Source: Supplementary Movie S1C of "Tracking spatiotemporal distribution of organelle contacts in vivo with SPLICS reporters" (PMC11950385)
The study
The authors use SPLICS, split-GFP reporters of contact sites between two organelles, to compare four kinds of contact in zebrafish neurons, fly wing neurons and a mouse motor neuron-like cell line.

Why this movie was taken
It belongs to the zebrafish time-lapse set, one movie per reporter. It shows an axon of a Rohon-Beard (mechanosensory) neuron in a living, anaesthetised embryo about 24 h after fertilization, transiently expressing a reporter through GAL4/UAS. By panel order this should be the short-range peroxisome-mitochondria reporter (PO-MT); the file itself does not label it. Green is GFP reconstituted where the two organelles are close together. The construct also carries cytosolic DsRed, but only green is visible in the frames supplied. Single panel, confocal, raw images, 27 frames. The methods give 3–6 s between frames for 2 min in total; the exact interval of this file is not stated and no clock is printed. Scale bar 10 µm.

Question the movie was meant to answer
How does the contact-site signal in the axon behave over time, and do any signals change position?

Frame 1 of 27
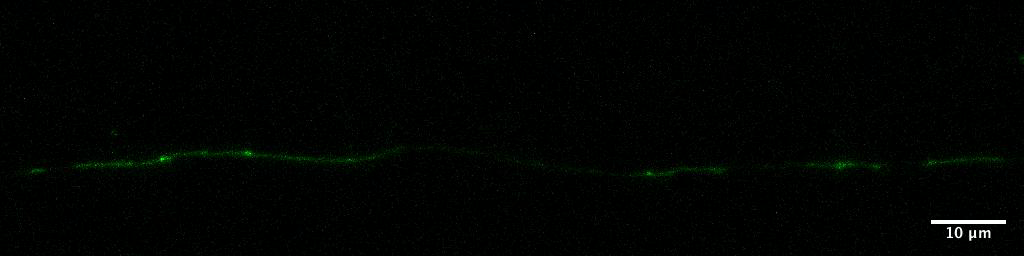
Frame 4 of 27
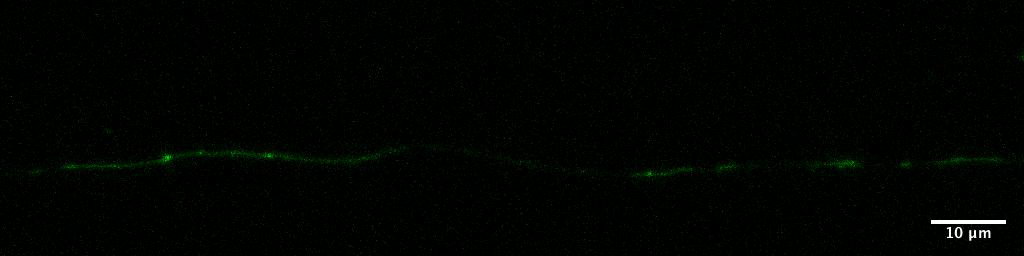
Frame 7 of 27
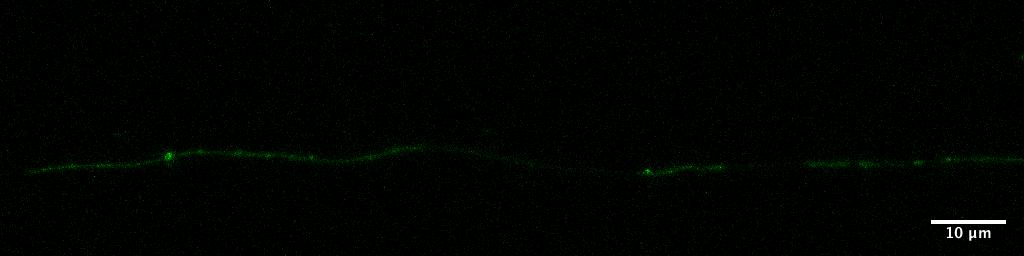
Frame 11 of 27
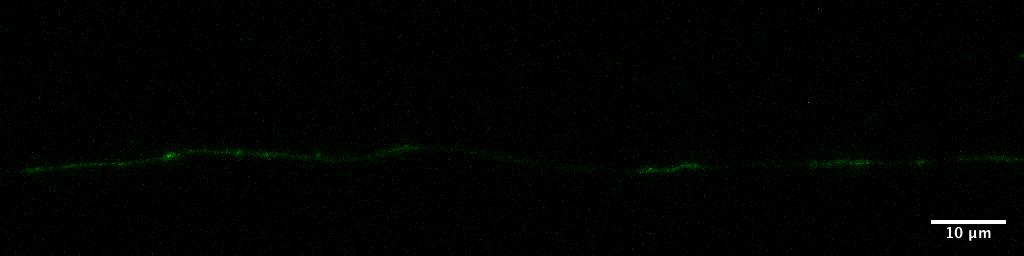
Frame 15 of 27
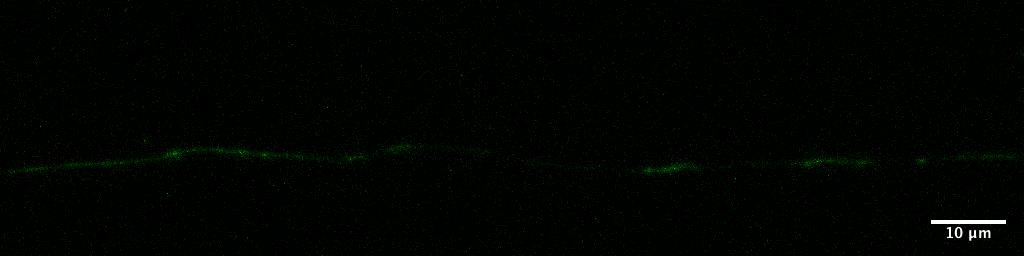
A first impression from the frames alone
The mid-axon stretch reverses its layout around a nearly fixed bright contact, as if a long organelle slid past a local tether. Seen: early on, the brightest contact is at the near end and a dimmer tail runs several micrometres toward the scale-bar end. The tail draws in, and by frames 23-27 the brightest contact is at the far end with a faint tail on the opposite side. By eye the stretch is about 10-12 µm long both early and late, while the bright site ends only about 2 µm from where it began. Inference: the notes treat this as compaction followed by spreading. A single mitochondrion of roughly constant length sliding backward past a held peroxisome or contact patch would explain both phases. The tether would then be mobile along the mitochondrial surface rather than fixed to one spot. Alternatives are two organelles, one leaving focus and another arriving, or the running contact supplying the late tail.

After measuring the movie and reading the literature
A contact-signal stretch shortens, then respreads on opposite side
In one fish nerve fibre, a glowing stretch marking contact between two organelles shortened toward an almost still bright spot and then spread out on the spot's other side, changing length too much to be one object of fixed length sliding past.

What cannot be tested comes first: this file has no mitochondrial or peroxisomal marker, so the number and identity of the organelles stay unknown, and everything below concerns one stretch of one axon. None of five other movies shows the same event, but only two carry this reporter and neither is zebrafish.

The first reader saw the stretch turn its layout around a nearly fixed bright spot and proposed one mitochondrion of constant length sliding past a tether. The turn-around is real. Early on, the stretch reaches 10.8 µm right and 1.9 µm left of the spot; in the last five frames 1.8 µm right and 7.9 µm left, with the spot displaced about 1.9 µm. Bleach-corrected signal on the right falls from 971 to 171 and on the left rises from 96 to 770. The fall is not steady, and total signal rises 13%, partly because the running contact arrives.

Constant length fails. The stretch halves from 12.2 to 6.1 µm before re-extending to 9.5 µm. From frame 7 to 17 the right end moves in by 36 px while the left end hardly moves. A simulated rigid slide with the same noise kept its length and an end-to-end correlation of 0.84; the real value is 0.42.

The shortening has a simpler look. In all three frames 3-5 the far end is a separate piece behind a gap as dark as the dim axon. It rejoins, and a bright band runs inward. A standing stretch plus one moving piece describes frames 6-18 acceptably, though it beats a single box in only 5 of 13 frames. I had thought the same piece then crossed and made the left tail. That test came out against me: in 5 of 5 frames 23-27 the standing part vanishes from the fit and the model does worse. The late phase involves the whole stretch. Between frames 20 and 23 both ends do move left, by 30 and 23 px, with the peak almost still, so a brief slide remains possible, as does one organelle contracting and re-extending. The running contact is not the sole source of the tail, which was already strong while the runner was outside the window.

Fig. 2C of the paper is this field and its kymograph contains the stretch without comment; Fig. 1C shows neurites running side by side, so the piece could even lie in a neighbour. Nearest opened work is mitochondria slowing as they pass stationary ones in zebrafish sensory axons. What remains is a real but single and probably ordinary rearrangement; dual markers would decide.

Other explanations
(a) One mitochondrion of constant length sliding past a tether through the whole movie: about 5%. From frame 7 to 17 the right end moves -36 px and the left +3.5 px. A simulated rigid slide with the movie's own residuals returned 12.0 / 11.8 / 12.0 µm by thirds and end-to-end correlation 0.84; the real data give 11.4 / 7.4 / 8.2 µm and 0.42; frame-to-frame steps correlate at -0.05. In its favour, a short slide inside phase 2: from frame 20 to 23 both ends move left (-30 and -23 px) while the raw peak moves only 654 to 658. 1 of 1 such episode, 3 steps; steps of frames 19-25 correlate at only 0.42 (6 steps). About 35% as a partial, late component.
(b) One continuous deformable organelle that shortens, then extends the other way: about 25%. One box plus peak fits frames 18-27 as well or better in nearly all frames. Against: the gap in frames 3-5, unless a thin or out-of-focus bridge.
(c) The running contact supplies the left tail: about 5% as sole cause. Left signal was already 500 in frame 23 with the runner at x 524, outside the window; it adds 218-282 in frames 24-25 and inflates the left end there.
(d) Focus or axon bending as main cause: about 5%. The axon shifts a few px in y and its bend near x 675 flattens late; this does not by itself move signal across the peak. No frames are duplicated.
(e) Overlapping neurites, with the piece in a neighbour: about 10%; the paper says projections of different neurons overlap in these bundles. Cannot be tested without the DsRed channel.

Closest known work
Nearest opened: PMC6579510 (passages): in zebrafish sensory axons, mitochondria passing stationary mitochondria pause or slow more often. Same: organelles meeting and passing in the same class of axon. Differs: mitochondria imaged directly (moving ones average 0.71 µm), no contact reporter, no change of a contact stretch. PMC11950385 (source; opened): same movie and kymograph, only speed and motility scored. PMC7699637 (passages): PO-MT probe design; time-lapse in Rohon-Beard neurons for ER-MT. PMC5888202 (passages): motor pull on tethered peroxisomes makes long protrusions; cultured cells with engineered MIRO1. PMC12114523 (passages): Rohon-Beard axon calibre changes, at 5 min intervals. PMC6307868 and PMC11722552: search abstracts only. What is left as new: a single, unlabelled example of a PO-MT contact stretch shortening and re-forming on the other side of a bright spot.

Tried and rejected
First crop missed the axon (y 180-220); redone at y 145-190. Threshold lengths were too jumpy because of the gap, so I used fits with bootstrap errors and a simulated rigid slide as positive control. Fits are unreliable in frames 5, 8 and 15-17, so medians are quoted. Static strip plus crossing piece as a full account: tested and rejected for frames 23-27. Strict conservation of green: not met, 13% rise. Off-axon landmarks were too weak for drift correction; a whole-axon axial shift is unlikely because spots elsewhere move in different directions. Reconstituted GFP is thought to be very stable (established knowledge), so signal may outlast real contact.

